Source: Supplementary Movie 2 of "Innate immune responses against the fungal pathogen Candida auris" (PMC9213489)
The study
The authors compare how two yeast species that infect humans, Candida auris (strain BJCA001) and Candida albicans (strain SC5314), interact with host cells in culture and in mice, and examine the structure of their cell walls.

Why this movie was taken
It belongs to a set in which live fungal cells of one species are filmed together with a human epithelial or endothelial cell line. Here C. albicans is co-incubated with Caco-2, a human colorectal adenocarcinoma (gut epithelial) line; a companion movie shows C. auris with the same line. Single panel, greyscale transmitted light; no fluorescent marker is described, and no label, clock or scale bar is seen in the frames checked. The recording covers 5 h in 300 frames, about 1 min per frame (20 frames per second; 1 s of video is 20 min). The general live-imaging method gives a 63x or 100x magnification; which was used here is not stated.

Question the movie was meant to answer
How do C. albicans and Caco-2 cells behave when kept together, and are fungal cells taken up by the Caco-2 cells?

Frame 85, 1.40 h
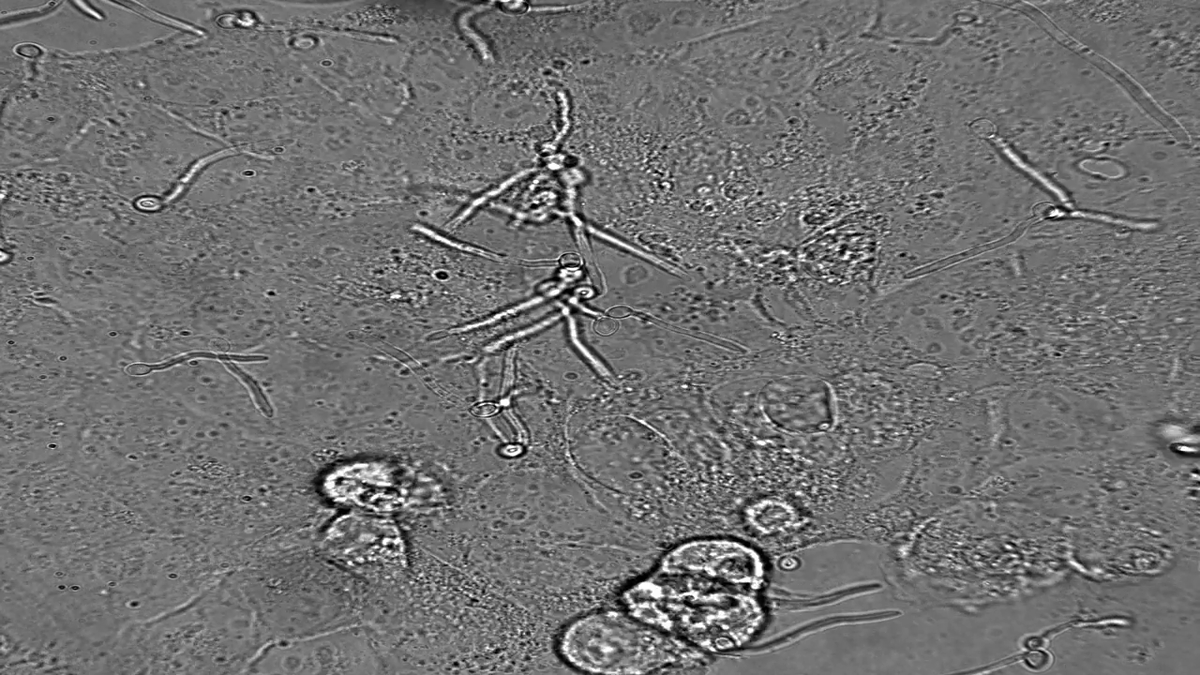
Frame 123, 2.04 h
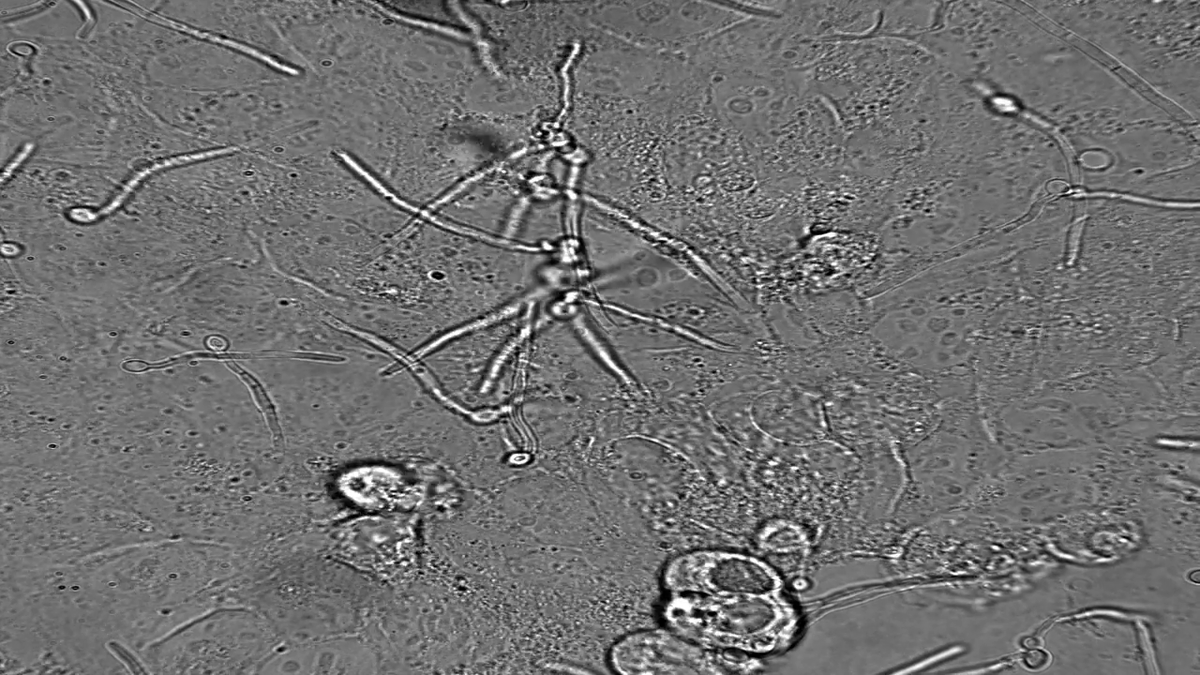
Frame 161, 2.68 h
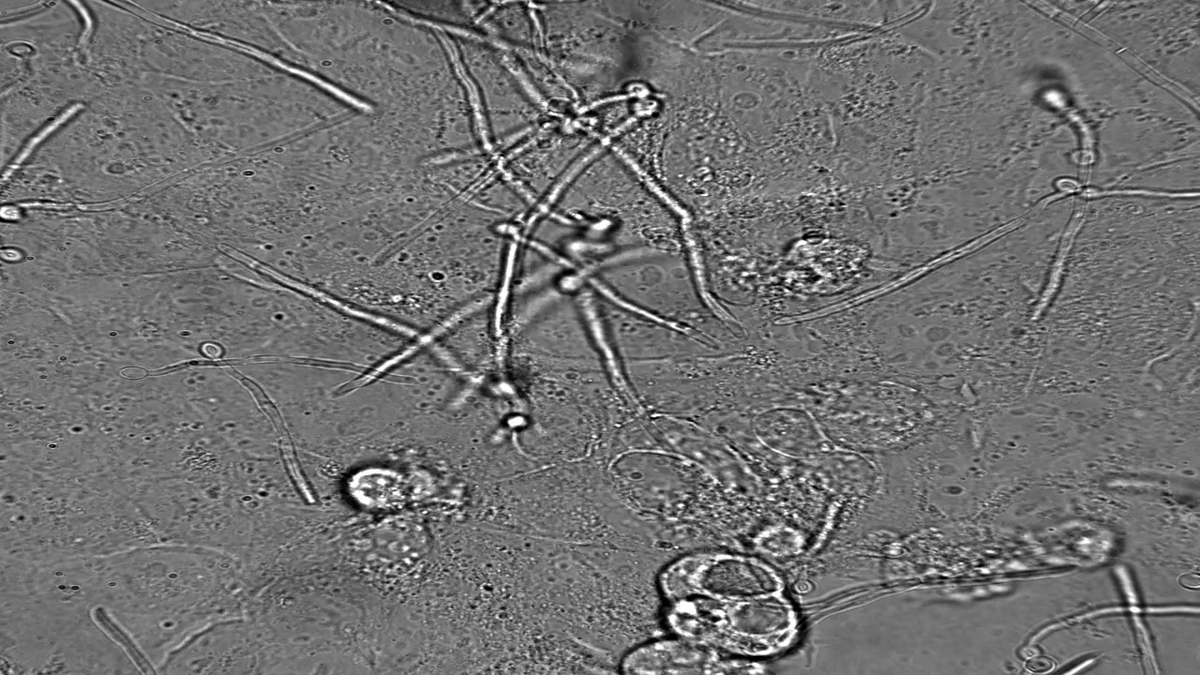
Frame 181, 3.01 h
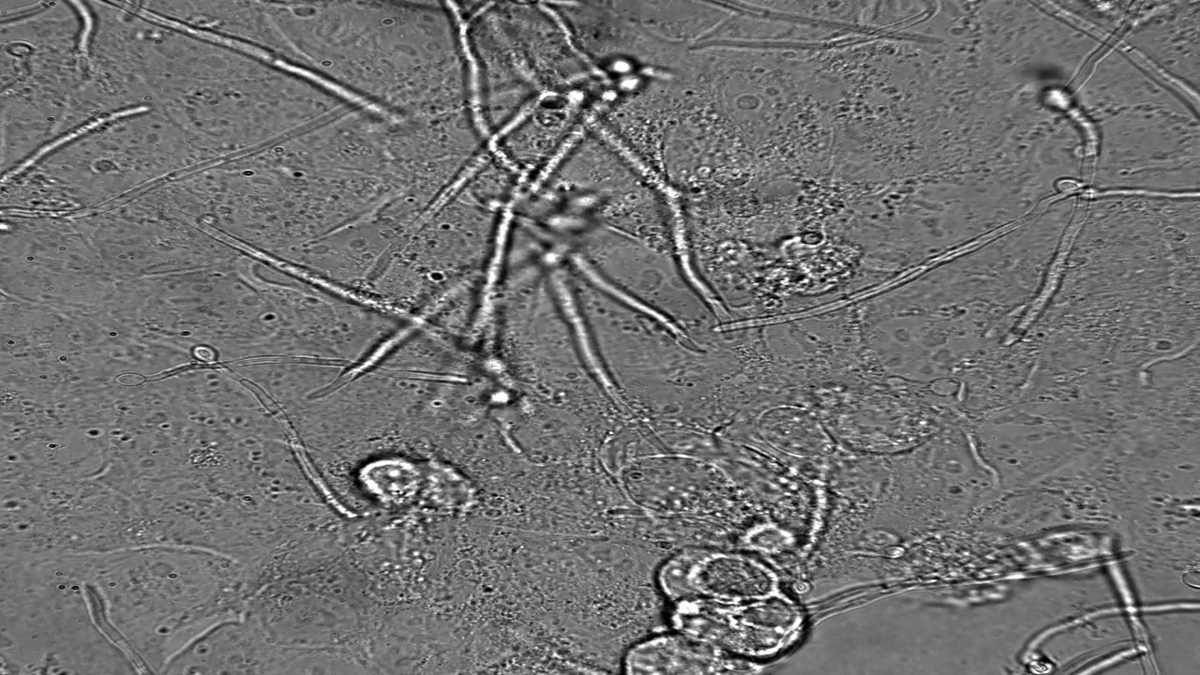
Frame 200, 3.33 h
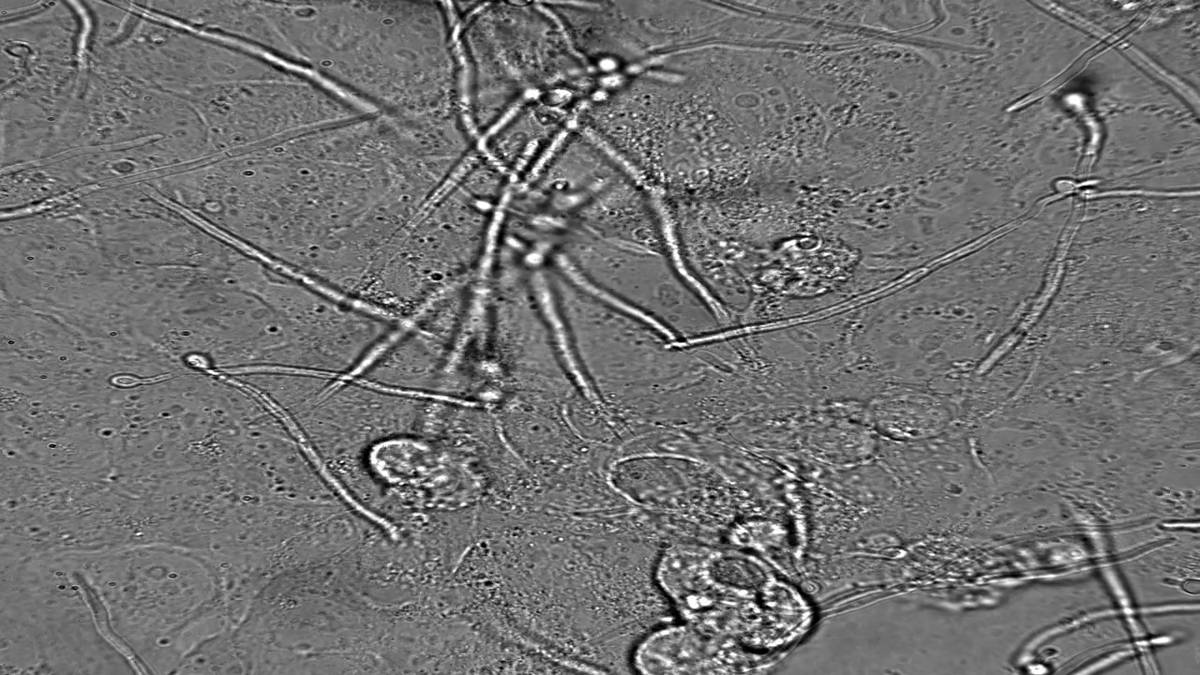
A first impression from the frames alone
A host ridge lies ahead of a hyphal tip, meets it, and a loop-like fold appears beside the shaft. Seen: a thin curved line appears on the sheet ahead of this tip by about 1.7–1.9 h. The tip meets it at about 2.2–2.4 h, with fine lines converging on the tip, and a U-shaped line lies beside the shaft at about 2.8–3.0 h. Inference: the tip may be pushing or tenting host membrane, or the host may be ruffling around it. Tenting is expected for pressure-driven penetration and ruffling for induced endocytosis, so this is a direct candidate for a host response. The ridge might instead be an existing cell border met by chance, as similar folds occur elsewhere.

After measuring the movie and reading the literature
Fungal thread meets existing gut-cell outlines
In one filmed encounter, a growing Candida albicans thread reaches the edge and inner rounded body of a gut cell that were already visible beforehand, so the lines ahead of it were not raised by the fungus, although the rim does look bent later as the thread passes.

The tests that would decide between tenting, ruffling and passive encounter need membrane, actin and depth labels, which this movie lacks. One measurement also goes against a purely passive reading: over frames 150-180, as the tip arrives, the inner rim moves 11 px while nearby granules hardly move.

The claim kept is narrow. In the one encounter examined, both lines existed before the tip met them. The inner arc is the rim of a smooth round body visible in the first frame; the outer line is the edge of the same granular cell, clear by frames 40-45. The tip reaches the edge at frames 72-84, about an hour earlier than reported. The U-shape at frame 178 continues that edge around the body.

Most rim movement happened before contact, during a shift of the whole cell, but the rim outran two granule patches by 14-26 px in total. Its later rest is weak evidence, because the cell came to rest too. A local test is more direct: columns just beside the tip moved together, with no dent over frames 140-230, though tracking failed at the contact column itself. The outer edge did not keep up with the tip, which extended beyond it as a dim double line. Of 21 tips scored in two frames, 1 exceeded the random 90th percentile for a line ahead; this was no excess. In 0 of 2 other movies was a tip-led ridge seen.

After the reported window, at frames 236-250, the rim near the shaft is displaced more than the rim away from it and is flattened along the shaft. This looks like bending by the passing hypha, but a second hypha crosses the body at the same time.

By hand placement, elongation fell from 3.0 to 0.6 px per frame at the edge, was 1.5 beyond it, fell to 0.4 at the rim, and rose to 2.1 on passing, against 2.0-4.1 in one free hypha. The slowing is seen in one hypha; hindrance and entry are inferred.

The source paper shows this field in Supplementary Fig. 5g and marks a hypha beside what appears to be the same body as possibly endocytosed; panel f shows an internalised segment beside a nucleus in fixed cells. The nearest paper, PMC9246882, already filmed hyphae tunnelling through Caco-2 cells beside nuclei, and PMC7488538 showed slowing and push-back in a resisting material. At most a single pause at an internal rim is left as new.

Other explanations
Tenting or pushing by the tip within the reported window, about 12%. For: the rim's 11 px movement over frames 150-180 without the granules, an arch of the edge near the shaft at frames 143-160, and late flattening of the rim. Against: lines predate contact; no local dent at x 635-655; no net rim advance over frames 180-240 with the tip against it. The rim's stop is weak evidence, since the whole cell also stops by about frame 150.
Host ruffling, about 7%. For: granules and short bright lines where the tip crosses the edge. Against: no new fold is needed; untestable without an actin marker.
Focus. Hyphae in focus look like dim twin lines even on the sheet, so dimming alone does not prove entry. Against its being everything: the change from bright to dim sits near the cell edge at frames 150-182.
Drift or splice: no jump above 4 px and no repeated frame; about 3 px of the arc's motion after frame 60 could be drift.

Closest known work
Nearest: PMC9246882 (opened, passages), live imaging of C. albicans in HeLa and Caco-2. Hyphae traverse cells in membrane tunnels and often extend beside nuclei; nuclear invasion never seen; Caco-2 traversal 97 ± 54 min. Same: a hypha passing a cell edge and running by a rounded body. Different: labelled membranes; no pause at a rim in the passages read.
PMC7488538 (opened, passages): in PDMS, penetration slows extension, buckles the filament and pushes the mother cell back. Same: slowing and backward base. Different: no host cell.
PMC8755444 (opened, passages): hyphae depress the host surface into invasion pockets.
PMC3351431 and PMC4775037 (opened, passages): ruffling and depressions by electron microscopy.
PMC4371639 (search result only): contact responses of tips.
Left as new: at most one example of a pause at, then passage along, an internal rim.

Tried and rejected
Fixed-axis kymograph: a poor tip record because the shaft rotates. Straightened strips: too small to time the tip objectively. Patch tracking of the second round body jumped sideways, not used as a control. Rim columns 665-675 partly lost the rim. Base movement is confounded by lifting of the yeast cluster. My earlier argument that the rim stops because the tip does not push it is withdrawn as decisive: the whole cell stops at about the same time.

